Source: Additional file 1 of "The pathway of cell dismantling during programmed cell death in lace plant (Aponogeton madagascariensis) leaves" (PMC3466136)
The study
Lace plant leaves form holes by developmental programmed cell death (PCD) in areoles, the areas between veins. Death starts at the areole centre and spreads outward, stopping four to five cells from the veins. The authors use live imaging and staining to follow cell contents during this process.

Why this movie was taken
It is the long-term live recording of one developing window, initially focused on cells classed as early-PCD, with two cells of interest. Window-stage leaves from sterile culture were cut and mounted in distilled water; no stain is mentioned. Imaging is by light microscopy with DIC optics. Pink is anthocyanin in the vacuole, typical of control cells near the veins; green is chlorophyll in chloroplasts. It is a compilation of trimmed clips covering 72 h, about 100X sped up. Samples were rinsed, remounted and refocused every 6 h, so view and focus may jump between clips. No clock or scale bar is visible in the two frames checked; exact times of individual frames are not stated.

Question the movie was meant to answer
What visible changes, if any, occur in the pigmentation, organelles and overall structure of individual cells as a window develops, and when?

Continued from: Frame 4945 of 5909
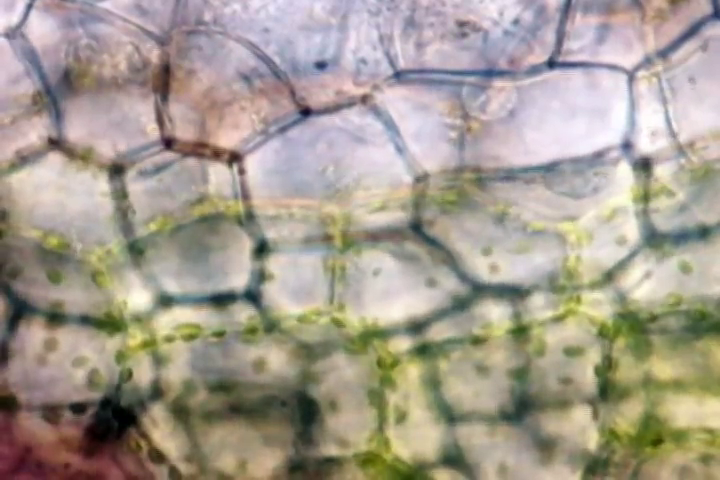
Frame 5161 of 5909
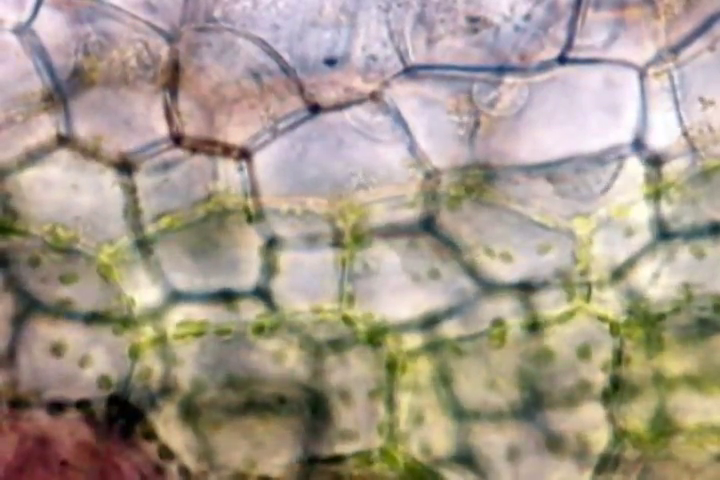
The cells vein-ward of the collapse are still moving chloroplasts, so their cytoplasm is probably alive while the browned cells nearby stay inert. In one deeper-layer cell, two chloroplasts swing from one above the other to side by side by mid-interval, and end in a loose row. Along the wall below, a string of chloroplasts thins and draws into one tight clump by mid-interval, leaving the wall beside it bare; the clump then stays put. Neighbours moving differently within fixed walls favours actin-based transport, although focus contributes.

The granule-filled dome against the wall of the cell closer to the margin gains a sharper, more deeply bowed edge late on. Its limited width and granular contents fit a nucleus pressed to the wall better than a whole protoplast drawing away, but an underlying cell's edge coming into focus remains possible. Faint nested arcs also stand out against a wall of the pale aggregate cell, perhaps folded membrane or its own nucleus out of focus. The rounded, bright-rimmed body stays against its wall. Anthocyanin and the wall network persist, and no new collapse is visible.

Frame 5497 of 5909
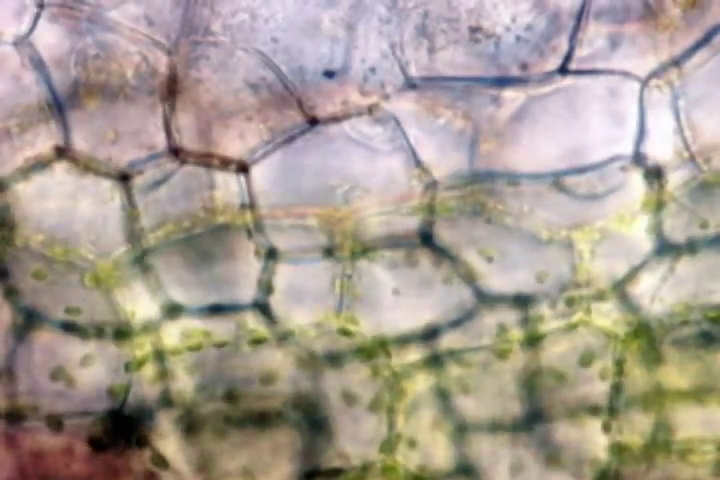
A second interior cell now appears to be entering the final phase, vein-ward of the first collapse. The authors label nuclear displacement at the rounded, bright-rimmed body pressed to the wall beside the aggregate cell, so it is a nucleus rather than a vesicle. It keeps its round outline throughout the label, then fades and is no longer distinct by the end, with only a pale oblique streak and yellowish-brown granules nearby. In the authors' account of lace plant PCD, a swelling vacuole pushes the nucleus aside, then the vacuole membrane ruptures and the nucleus condenses. Neither later step is resolved here, and the nucleus could have left focus. The cell's walls remain.

The granule-filled dome in the next cell vein-ward flattens against its wall. If it is a nucleus, the vacuole of that cell may be pressing on it too, which would place a third cell on the same path; focus could also contribute.

Beside the anthocyanin-rich corner, a single chloroplast profile resolves into at least two, probably overlapping chloroplasts separating, while chloroplasts in the neighbouring cell hold fairly steady after an early shift. Chlorophyll and anthocyanin persist there, consistent with those cells surviving.

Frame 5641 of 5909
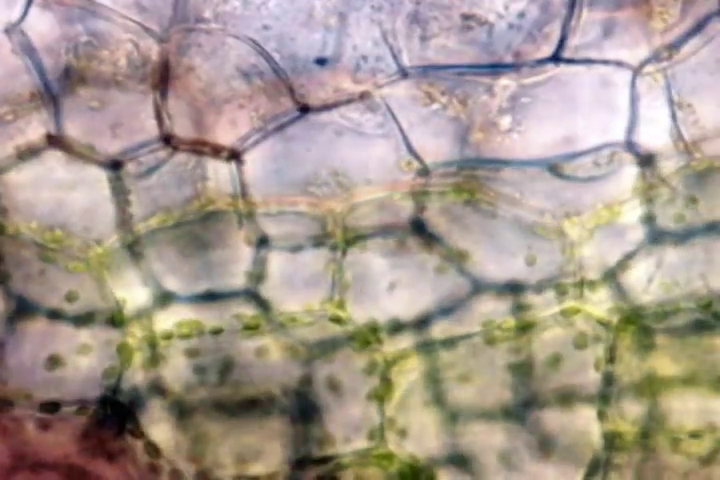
The interior appears to be continuing its final dismantling. In the pale cell beside the yellowish-brown granules, probably the one losing its nucleus earlier, a small bright-rimmed round body emerges by mid-interval, becomes a larger clear oval, then gives way to a cluster of bright granules. A membrane vesicle from a failing vacuole or plasma membrane could do this; the displaced nucleus returning to focus is also possible. The last step coincides with a shift in view, so fragmentation was not established. The cell's walls persist, as after the first collapse.

Chloroplasts nearer the margin still move. In one cell, a chloroplast slides along toward a multi-wall junction while its neighbour turns from a narrow profile to a round one, as a lens-shaped chloroplast would on rotating. Beside the anthocyanin-rich corner, the two that separated earlier overlap again, so that spacing was reversible. This fits streaming in living cytoplasm, with Brownian motion possible. Anthocyanin and chlorophyll persist there.

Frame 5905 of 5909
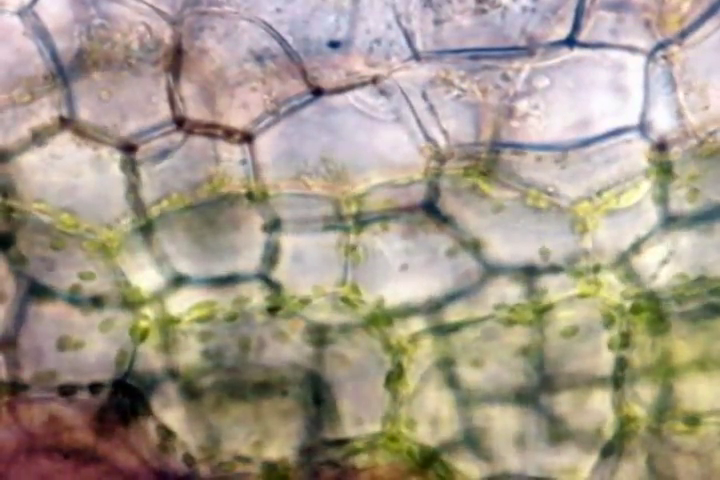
The second interior cell reaches the end of its protoplast's life as its plasma membrane peels off the wall. The authors label plasma membrane collapse at the wall it shares with the aggregate cell. At first a single line marks that boundary; toward the end of the label a second, thin and uneven line separates from it into the dying cell, moves further away within a short span, then holds its distance. The protoplast has lost its pressure against the wall and shrunk, while the wall stays where it was. Yellowish-brown granules and small round bodies lie within the retracted contents and barely move, as expected of debris without living cytoplasm. This repeats the first cell's order, nuclear displacement and then membrane collapse. No hole has opened here.

The granule-filled dome in the next cell vein-ward fades as focus shifts, so its fate stays open. Beside the anthocyanin-rich corner, paired chloroplasts separate by mid-interval and then draw close again, while one in the cell above barely moves. This fits continuing streaming, though Brownian motion is possible. Anthocyanin and chlorophyll persist there: cells toward the margin still look alive while the interior dies, consistent with the known outward spread of PCD that spares cells near veins.

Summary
Lace plant leaf cells die in a gradient: cells deep in the areole dismantle themselves while those near veins survive. At the start (frame 1), early-PCD cells had little anthocyanin but kept chlorophyll and intact walls. Labels mark an aggregate (61–131), transvacuolar strands (541–581), a small aggregate (801–861) that had been present from the start, and a large aggregate in that same cell (3231–3301). A reddish-brown wall was visible by 2389, with stronger browning and granular deeper cells by 3211. Between 4009 and 4393 an interior cell died: its nucleus, lying against the wall, condensed to about two-thirds of its width (4051–4121), and plasma membrane collapse followed (4141–4211). A second cell, further vein-ward, showed nuclear displacement (5301–5371), then its plasma membrane visibly peeled from the wall (from about 5710, labelled 5661–5731). The corner cells kept anthocyanin, chloroplasts kept moving near the margin, and no wall gap opened. The clips span 72 h, but trimming prevents converting frame numbers to hours.

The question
The movie answers it partly. Pigment declines first: anthocyanin is already scarce in frame 1. Interior cells become less green relative to cells nearer the margin during the first half, but abrupt colour and focus changes between clips (for example near 1881 and 3211) prevent measuring chlorophyll loss, and the fading of the pale pink margin coincides with such a change. Aggregates come next, then browning, nuclear displacement and plasma membrane collapse. The last two steps are best supported because two cells repeat them; nuclear condensation was clear in the first cell only. In the authors' account, vacuole rupture falls between nuclear displacement and condensation; it was not resolved here. Walls outlast the protoplasts. Aggregate identity and wall breakdown were not resolved, and the change from small to large aggregate was not followed continuously.

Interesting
1. A wall browned (by 2389, strongly by 3211) well before the labelled collapse of a nearby cell (4051–4211). Phenolics may oxidise before, or independently of, that cell's death, perhaps leaking from deeper dying cells. A central phenolic ring was reported to form 36–48 h into similar live recordings, faint or incomplete unless antioxidants were given (PMC5486552). Confidence: moderate for the browning, low for the cause. Test with phenolic stains, wall autofluorescence and oxidase inhibitors alongside a viability dye.

2. A granule-filled dome flattened against the wall of the cell vein-ward of the second collapse (4741–5761). It looks like a nucleus pressed aside by a swelling vacuole, so death may be staged cell by cell, with the next cell already preparing. Confidence: moderate that it is a nucleus, low that the cell is committed. Test with a nuclear stain and a vacuole-membrane marker, following neighbours in sequence.

3. A deeper cell layer has chloroplast-lined walls toward the margin and brownish clumps toward the interior (4393–5905). In a companion movie the authors note that mesophyll plasma membranes collapse before epidermal ones, so layers may die in order. Confidence: moderate for the layer, low for the order here. Test with confocal stacks and viability staining, timing death in each layer.

4. Chloroplasts kept regrouping reversibly close to collapsed cells (4621–5905), so survivors may keep working streaming until late, with a sharp life–death boundary. Confidence: moderate, as Brownian motion and focus contribute. Test by tracking chloroplasts with actin inhibitors such as latrunculin, together with viability and vacuole-membrane markers.

